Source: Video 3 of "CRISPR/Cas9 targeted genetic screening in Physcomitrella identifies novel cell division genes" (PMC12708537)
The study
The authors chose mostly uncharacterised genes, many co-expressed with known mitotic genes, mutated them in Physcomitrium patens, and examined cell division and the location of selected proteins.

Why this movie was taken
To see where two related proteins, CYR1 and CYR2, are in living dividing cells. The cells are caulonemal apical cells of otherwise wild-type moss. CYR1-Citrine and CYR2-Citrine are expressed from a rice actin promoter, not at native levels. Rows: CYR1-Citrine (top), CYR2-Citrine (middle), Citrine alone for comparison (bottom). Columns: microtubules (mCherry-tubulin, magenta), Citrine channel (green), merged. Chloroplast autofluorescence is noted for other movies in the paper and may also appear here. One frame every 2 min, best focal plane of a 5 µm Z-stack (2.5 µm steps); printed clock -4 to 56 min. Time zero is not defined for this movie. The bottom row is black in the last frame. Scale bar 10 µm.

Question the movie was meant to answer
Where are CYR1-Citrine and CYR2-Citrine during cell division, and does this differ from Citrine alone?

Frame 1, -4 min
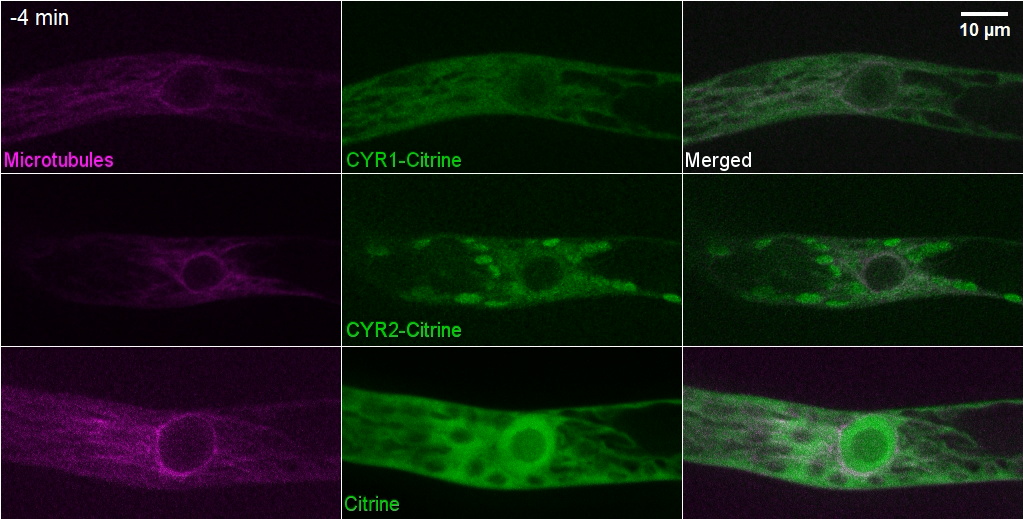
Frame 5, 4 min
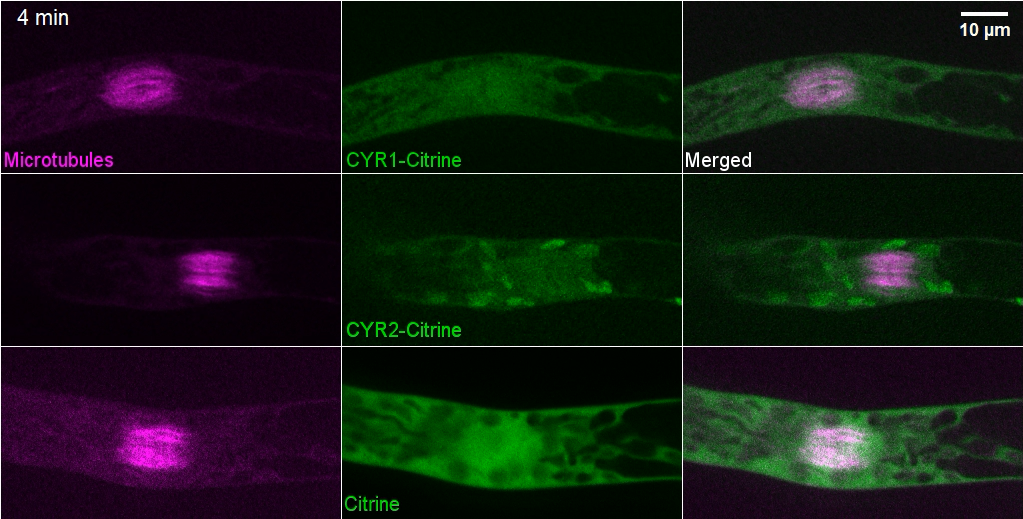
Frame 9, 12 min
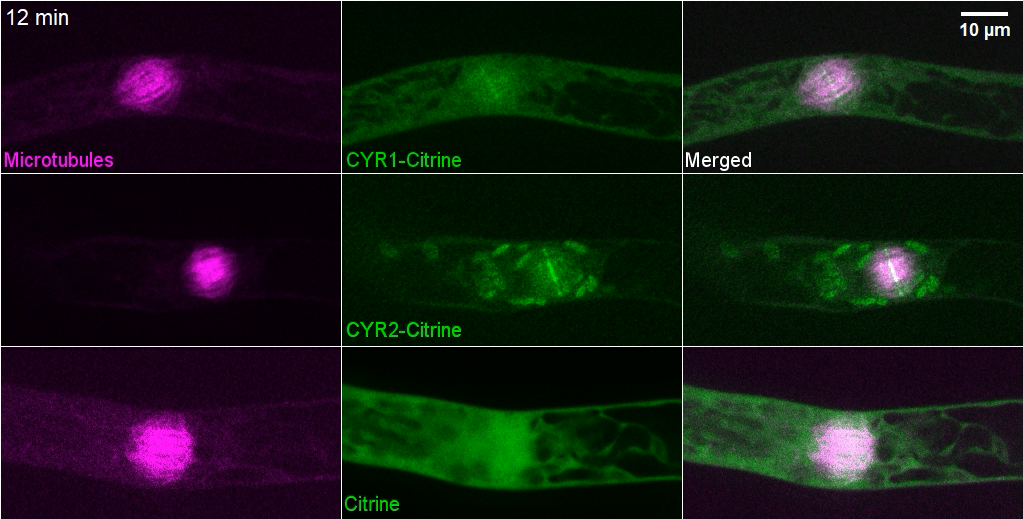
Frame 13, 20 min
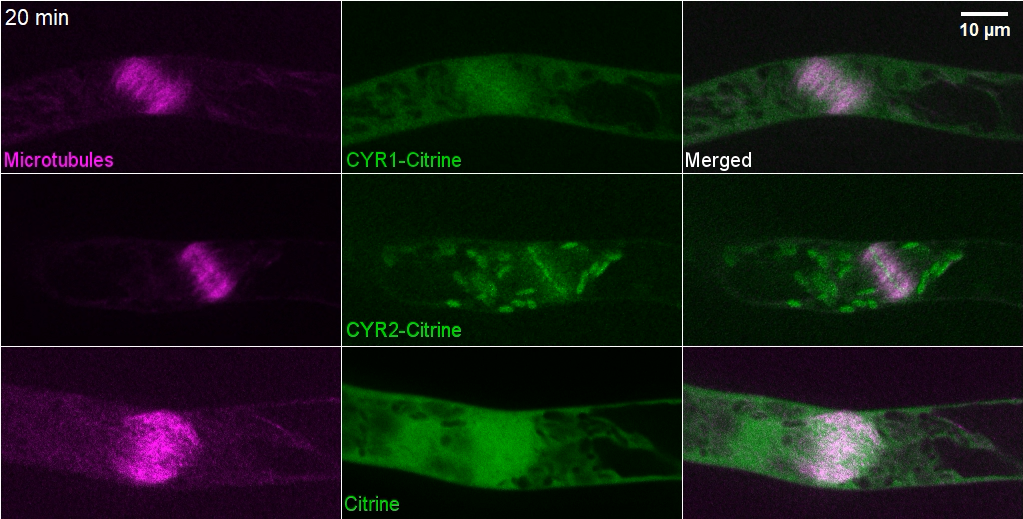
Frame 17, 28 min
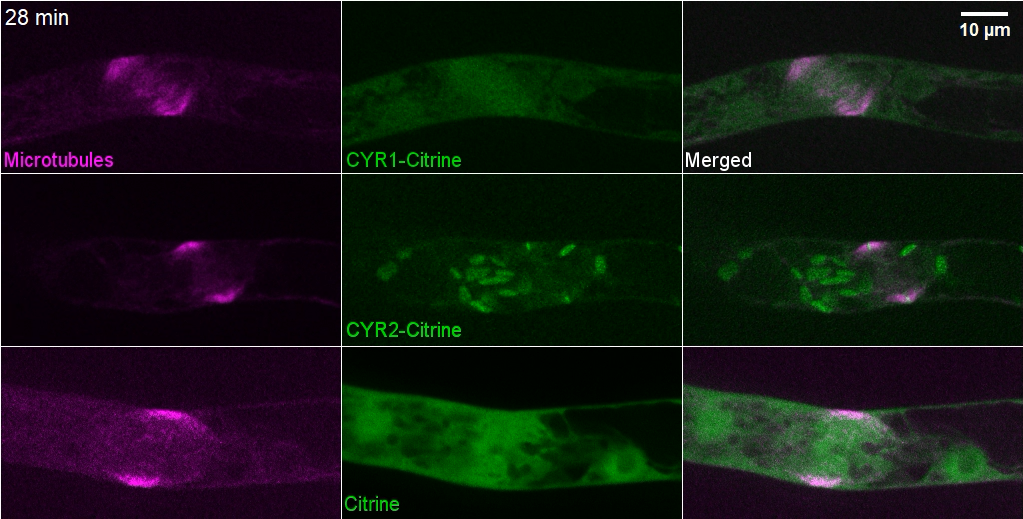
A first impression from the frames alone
CYR2 is recruited to the midzone around anaphase and remains at the phragmoplast midplane until the centre clears. Seen: CYR2-Citrine is diffuse in the spindle at 4-6 min. It forms a faint midplane band at 8 min and a sharp line at 10-12 min, lengthens with the array, and disappears from the centre between 24 and 26 min as central tubulin clears. Free Citrine forms no line. Inference: a binding site is created, or a mitotic block released, at anaphase, and binding depends on phragmoplast microtubule overlaps or newly delivered plate material rather than the mature plate. Established knowledge: MAP65-type overlap proteins behave in a similar way. This is a clear stage-specific localization of a largely uncharacterised protein.

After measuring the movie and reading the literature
CYR2 marks the growing plant division plate
In the one dividing moss cell shown, the tagged protein CYR2 gathers in a thin line across the middle of the wall-building microtubule array, spreads outward with it and ends as two spots at the cell edge; the source paper already reports this midzone location.

What cannot be tested comes first: there is one CYR2-Citrine cell, overexpressed, without a chromosome, overlap or membrane marker, and with no drug treatment. Where the protein sits can be checked; why it goes there cannot.

Plant cells build their new wall between two facing sets of microtubules, the phragmoplast. The first reader saw CYR2 gather at its middle and leave the centre together with the tubulin. The pixels confirm this in 1 of 1 cell. No line stands out at 2-6 min although the spindle is bright. A faint band appears at 8 min (ridge 18), a sharp line at 10 min (43), a peak at 12 min (70), and little is left at 26 min (6). The line is about 1 µm wide inside a 5-7 µm array, with no matching tubulin peak, so bleed-through does not explain it. It widens with the array, and the centres of both fade together. Free Citrine, in one cell, fills the phragmoplast but draws no line.

The first account stops early: two spots persist at the cell edges, within cortical tubulin, until 34 min. The signal thus follows the array from disc to ring. The spots dim sharply at 36 min while peak tubulin is still high, but the bright tubulin area shrinks in the same step, so an early departure is only a weak lead.

The relative CYR1 draws a weaker line in the main movie but no clear thin line in the Video 2 cell, which begins late and has a tilted array. The claim is therefore kept to CYR2.

Best reading: CYR2 belongs to the active phragmoplast midzone. That it marks active array and not finished plate is an inference from its loss from the centre. Overlap binding and vesicle delivery remain open, and a binding site made, or a block released, at anaphase is untested. Another midzone protein, SpinMi, is banded already at metaphase, so a midzone location is not by itself enough to predict CYR2's later arrival.

The paper already reports the finding: bright midzone signal in cytokinesis that expands and fuses with the cell boundaries, shown in Fig 3B in what appears to be this cell, whose 'anaphase' panel matches the 8 min frame. Native tagging gave no signal, and double mutants have division defects, so two of the proposed checks were already done. Moss For2A has a similar spindle-absent, midzone, then edge sequence. Verdict: real in this cell, of a familiar kind, and already published.

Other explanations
1. Tubulin bleed-through making the line: rejected (about 1%). Tubulin is bright at 4-6 min without a line; the line is about a sixth of the array's thickness and tubulin has no such peak. It is less firmly excluded for broad cortical signal in CYR1 cells.
2. Soluble protein filling the phragmoplast, or an edge-on effect: rejected for the line (about 2%); the one free-Citrine cell fills the region without a line. May explain the haze.
3. Chloroplast autofluorescence: rejected (about 1%); thin straight line fixed to the midplane, chloroplasts are separate moving ovals.
4. Component kept in the mature plate: unlikely (about 5%); centre lost by 26 min, spots by 36 min. Bleaching or display threshold could hide a weak residue.
5. Focus change: unlikely for the gradual central clearing; open for the 34-36 min spot loss. Green detail did not drop (high-frequency p99 25.4 to 29.1), but that is driven by chloroplasts, and tubulin sharpness fell (0.300 to 0.258).
6. Overexpression artefact: open. Actin promoter, no native signal. Double-mutant cytokinesis defects support relevance of the genes, not this exact location.

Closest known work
Nearest: PMC12708537 (source, opened): same cell and same claim. Left as new: only the measured timing, the centre clearing with tubulin and the edge-spot fading, in one cell.
PMC4171706 (opened by keyword): moss For2A-GFP is absent from the spindle in metaphase-anaphase, then at the phragmoplast midzone and kept on its edge; Myo8A-GFP goes from spindle midzone to phragmoplast midzone to leading-edge ring. Same geometry; different proteins.
PMC13323771 (opened by keyword): Arabidopsis class II kinesin-12s and RAB-A2a at the midzone, Kin-12A at the leading edge; cites Yamada 2025 for moss kinesin-12 vesicle transport. Different proteins and plant.
PMC6747500 (opened by keyword): review of kinesin-12 at the midzone; no CYR in the passages read.
PMC11074315 (opening of abstract only): alpha-Aurora and MAP65-3 at the midzone, disc-to-ring transition.
PMC3875731 (moss MAP65): not in the open collection, so the MAP65 likeness is recalled, not tested.
One search on the CYR family annotation found no other CYR paper.

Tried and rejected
- The first, wider ridge search let free Citrine score up to 19 after 28 min from uneven cytoplasm; the midplane-held search replaced it.
- CYR2-row ridge scores of 34-50 at 34-36 min are chloroplasts crossing the plane.
- Top-spot excess 42 at 38 min conflicts with 11 in the fixed-position measure; a chloroplast is near, so it was not used.
- CYR1 values of about 82 at 50-54 min are the panel label.
- The threshold missed the upper line segment at 24 min that is visible by eye; extents at 22-24 min are approximate.
- The first Video 2 crop cut the cell; repeated uncropped: no clear thin CYR1 line.
- The early-departure idea was weakened by the tubulin area check.

